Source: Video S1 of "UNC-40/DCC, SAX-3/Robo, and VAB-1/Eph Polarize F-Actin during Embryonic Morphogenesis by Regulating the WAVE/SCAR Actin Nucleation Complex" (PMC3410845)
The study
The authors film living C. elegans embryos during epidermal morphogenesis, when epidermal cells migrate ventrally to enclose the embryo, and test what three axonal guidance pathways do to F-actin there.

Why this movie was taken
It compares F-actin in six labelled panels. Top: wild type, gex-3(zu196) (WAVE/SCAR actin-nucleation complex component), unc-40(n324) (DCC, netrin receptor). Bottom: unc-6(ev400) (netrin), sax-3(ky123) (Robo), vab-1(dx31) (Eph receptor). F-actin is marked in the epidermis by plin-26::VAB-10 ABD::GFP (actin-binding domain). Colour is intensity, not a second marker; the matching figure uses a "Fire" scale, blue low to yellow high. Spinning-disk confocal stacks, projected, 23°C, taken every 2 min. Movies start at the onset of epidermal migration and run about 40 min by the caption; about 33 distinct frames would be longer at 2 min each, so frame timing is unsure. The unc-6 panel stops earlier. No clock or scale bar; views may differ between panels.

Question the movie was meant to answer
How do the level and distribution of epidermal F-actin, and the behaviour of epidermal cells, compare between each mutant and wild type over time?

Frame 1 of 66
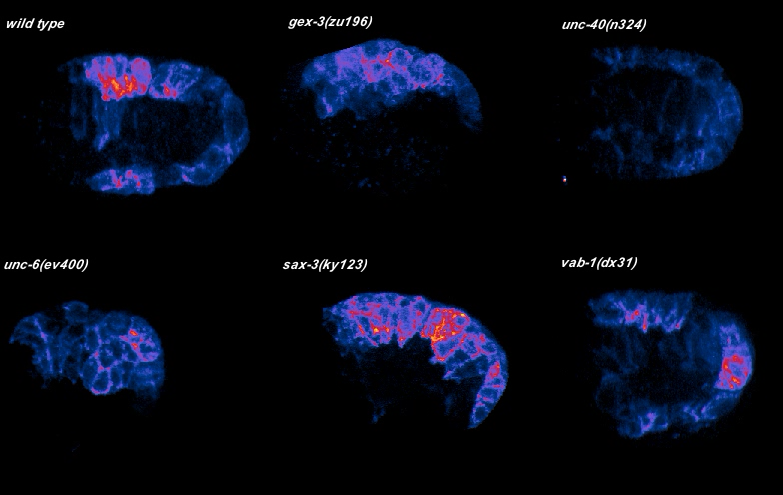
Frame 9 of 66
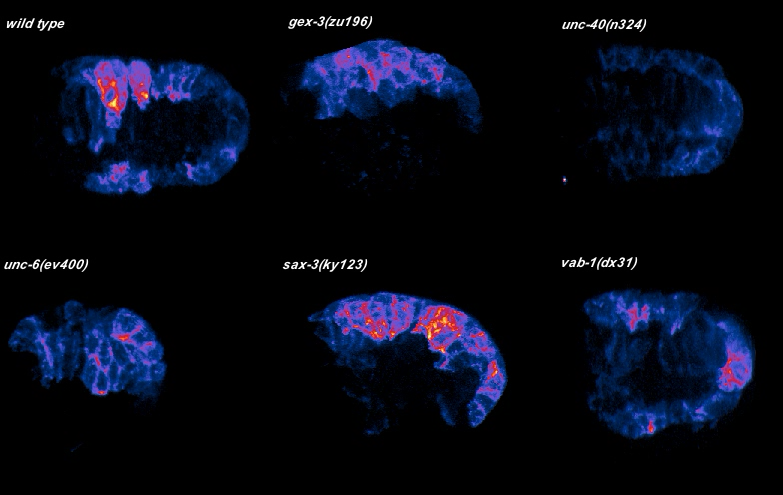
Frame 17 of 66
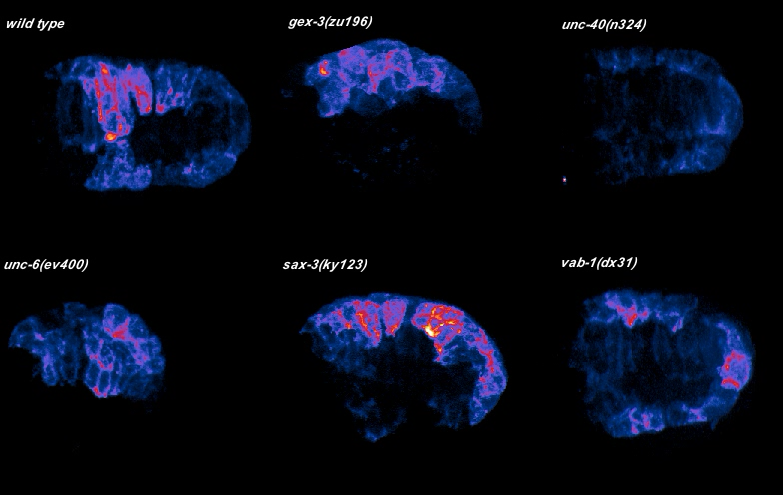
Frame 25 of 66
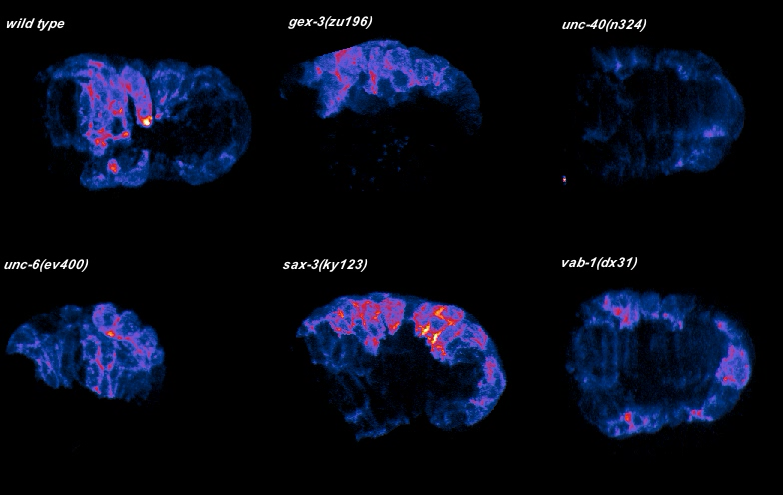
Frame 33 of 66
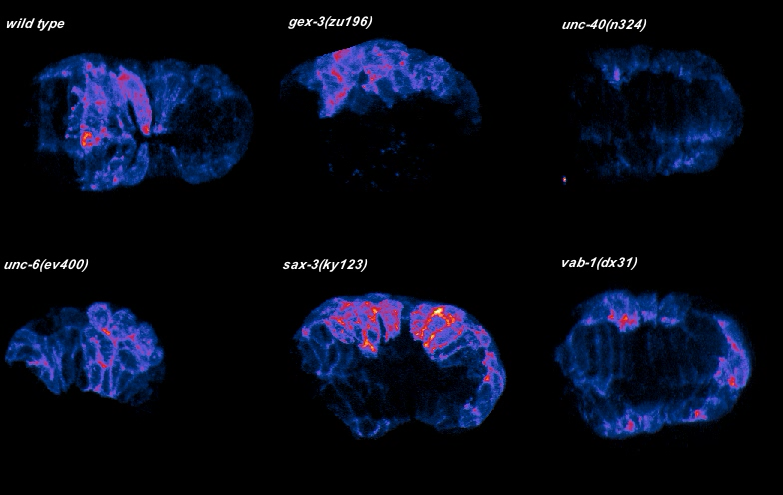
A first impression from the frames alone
Two guidance-receptor mutants depart in opposite directions in F-actin, and migration does not follow the amount. Seen: sax-3 epidermis carries strong VAB-10 probe signal across many cells, including foci at ventral tips (posterior cluster frames 13-28, anterior tip frames 30-54), yet its edge gains little ground. unc-40 is the dimmest panel, yet an anterior cluster extends across much of the gap (frames 41-61). Inference: SAX-3 may restrain or redistribute actin while UNC-40 promotes it, and forward movement depends on where actin is built and whether it couples to the substrate. Caveats are one embryo each, different views and possible transgene variation.

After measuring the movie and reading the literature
Bright sax-3 embryo misleads; average actin falls
One worm embryo lacking the Robo receptor SAX-3 looks much brighter for actin than one lacking the netrin receptor UNC-40 yet its cells advance less, but the paper's averages show leading-edge actin lowered in both, and the authors already conclude that where actin sits matters more than how much there is.

During ventral enclosure, epidermal cells reach around the embryo, led by anterior Leading Cells. The first reader saw a bright sax-3 (Robo) embryo that hardly advanced and a dim unc-40 (DCC) embryo that did, and proposed that SAX-3 restrains actin while UNC-40 promotes it. The decisive tests, namely view-matched embryos with a second marker and F-actin in the double mutant, cannot be run from these files, so mechanism is untested here.

Seen, in one embryo per genotype: sax-3 is about 1.8-2.3 times unc-40 in mean colour index, and its whole panel also exceeds wild type. The unc-40 tip advances about 60 px, the sax-3 tip 0-17 px depending on threshold; relative to visible embryo height, unc-40 goes from 0.06 to 0.62 and sax-3 from 0.38 to 0.44 once both sides show. Views are tilted, and unc-40 is frozen at the end.

Not seen: an excess over wild type where cells migrate. At the Leading Cell tip, sax-3 (60-105) overlaps wild type (68-118), and the brightest early foci are posterior. Video S2 repeats the contrast because it is the same recording. Video S3, the one independent sax-3 recording, has dim leading cells, although its neighbouring cells are bright. So the contrast repeats in 0 of 1 independent movies, while a sax-3 excess outside the leading cells stays possible.

The paper settles the average. Raw leading-edge measurements put both mutants below wild type: roughly 65 (n=7), 46 for sax-3 (n=15) and 41 for unc-40 (n=12). WAVE and CED-10 data treat SAX-3 as a positive regulator. The double mutant is synergistically worse (53% lethality, n=305), which does not fit mutual antagonism.

The reader's second point, that migration does not follow actin amount, is the authors' own conclusion: polarisation matters more than total level. The nearest other paper I opened, on CDC-42 pathway mutants, finds raised leading-edge F-actin without a significant change in protrusion rates.

One loose end runs against my own reading. This sax-3 embryo does gain ventral enrichment (up to about 1.6) without advancing much, while unc-40 moves fastest when its tip is no brighter than the cell behind. One embryo each, tilted views and cell thinning make this weak (7%), and the paper's averages (n=4 each) point the other way.

Verdict: a real single-embryo contrast, misleading about sax-3 on average, and otherwise already in the source paper.

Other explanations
(1) SAX-3 restrains total leading-edge F-actin while UNC-40 promotes it (first reader): about 5%. For: panel brightness, including above wild type. Against: Fig. 2C; lowered WAVE and CED-10 in sax-3; the unc-40; sax-3ts double is worse, not compensated (25.5 C: 19% Full Gex, 53% lethality, n=305, against 3%/12% and 1%/2%). The UNC-40 half alone is supported by the paper (n=12).
(2) A real sax-3 excess outside the leading cells (lateral/posterior epidermis) that the 36x36 px leading-cell box misses: about 15%. For: posterior foci and bright right-hand cells in S3, so 2 of 2 sax-3 recordings have bright non-leading cells. Against: wild-type and vab-1 panels have bright patches too; view shows more lateral cells; no count in the paper found.
(3) Probe expression, projection thickness or display: cannot be excluded as a contributor. For: no second marker, tilt. Against: same integrated array mcIs51 crossed in; paper quantified raw images and applied the same enhancement across each figure mosaic; not stated for movies in passages read.
(4) Substrate or adhesion failure in sax-3: untested; the movie has no such marker.

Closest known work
PMC3410845 (source, opened): same embryos and the same statement that amount matters less than distribution; differs in that averaged sax-3 leading-edge F-actin is reduced, opposite to the reader's claim. PMC7710025 (opened; RGA-8/CDC-42/WSP-1): same tissue and stage, raised leading-edge F-actin in wsp-1 and rga-8 without significant change in protrusion rates; different genes, and no sax-3 or unc-40 F-actin data found in the passages read. PMC2045632 (UNC-34/Enabled) seen in search only, not opened. Left as new: only the single-embryo mismatch between ventral enrichment and advance (novel case).

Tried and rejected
Frozen and doubled frames found (6). First tip tracker used windows that included black background and lost the wild-type edge (19); replaced by masked windows at three thresholds after one failed run (24, 30). At the strictest threshold sax-3 advance is 0 px, so its value is threshold-sensitive. Height-normalised advance run on request; the sax-3 first interval is invalid (36). S2-to-main template match: good for three panels, poor for vab-1 (36). S3 p95/p99 rejected because white labels entered the windows (14, 30). Six searches (17, 18, 22, 25-27) found no paper reporting raised epidermal F-actin in sax-3; the search matches titles and abstracts only.

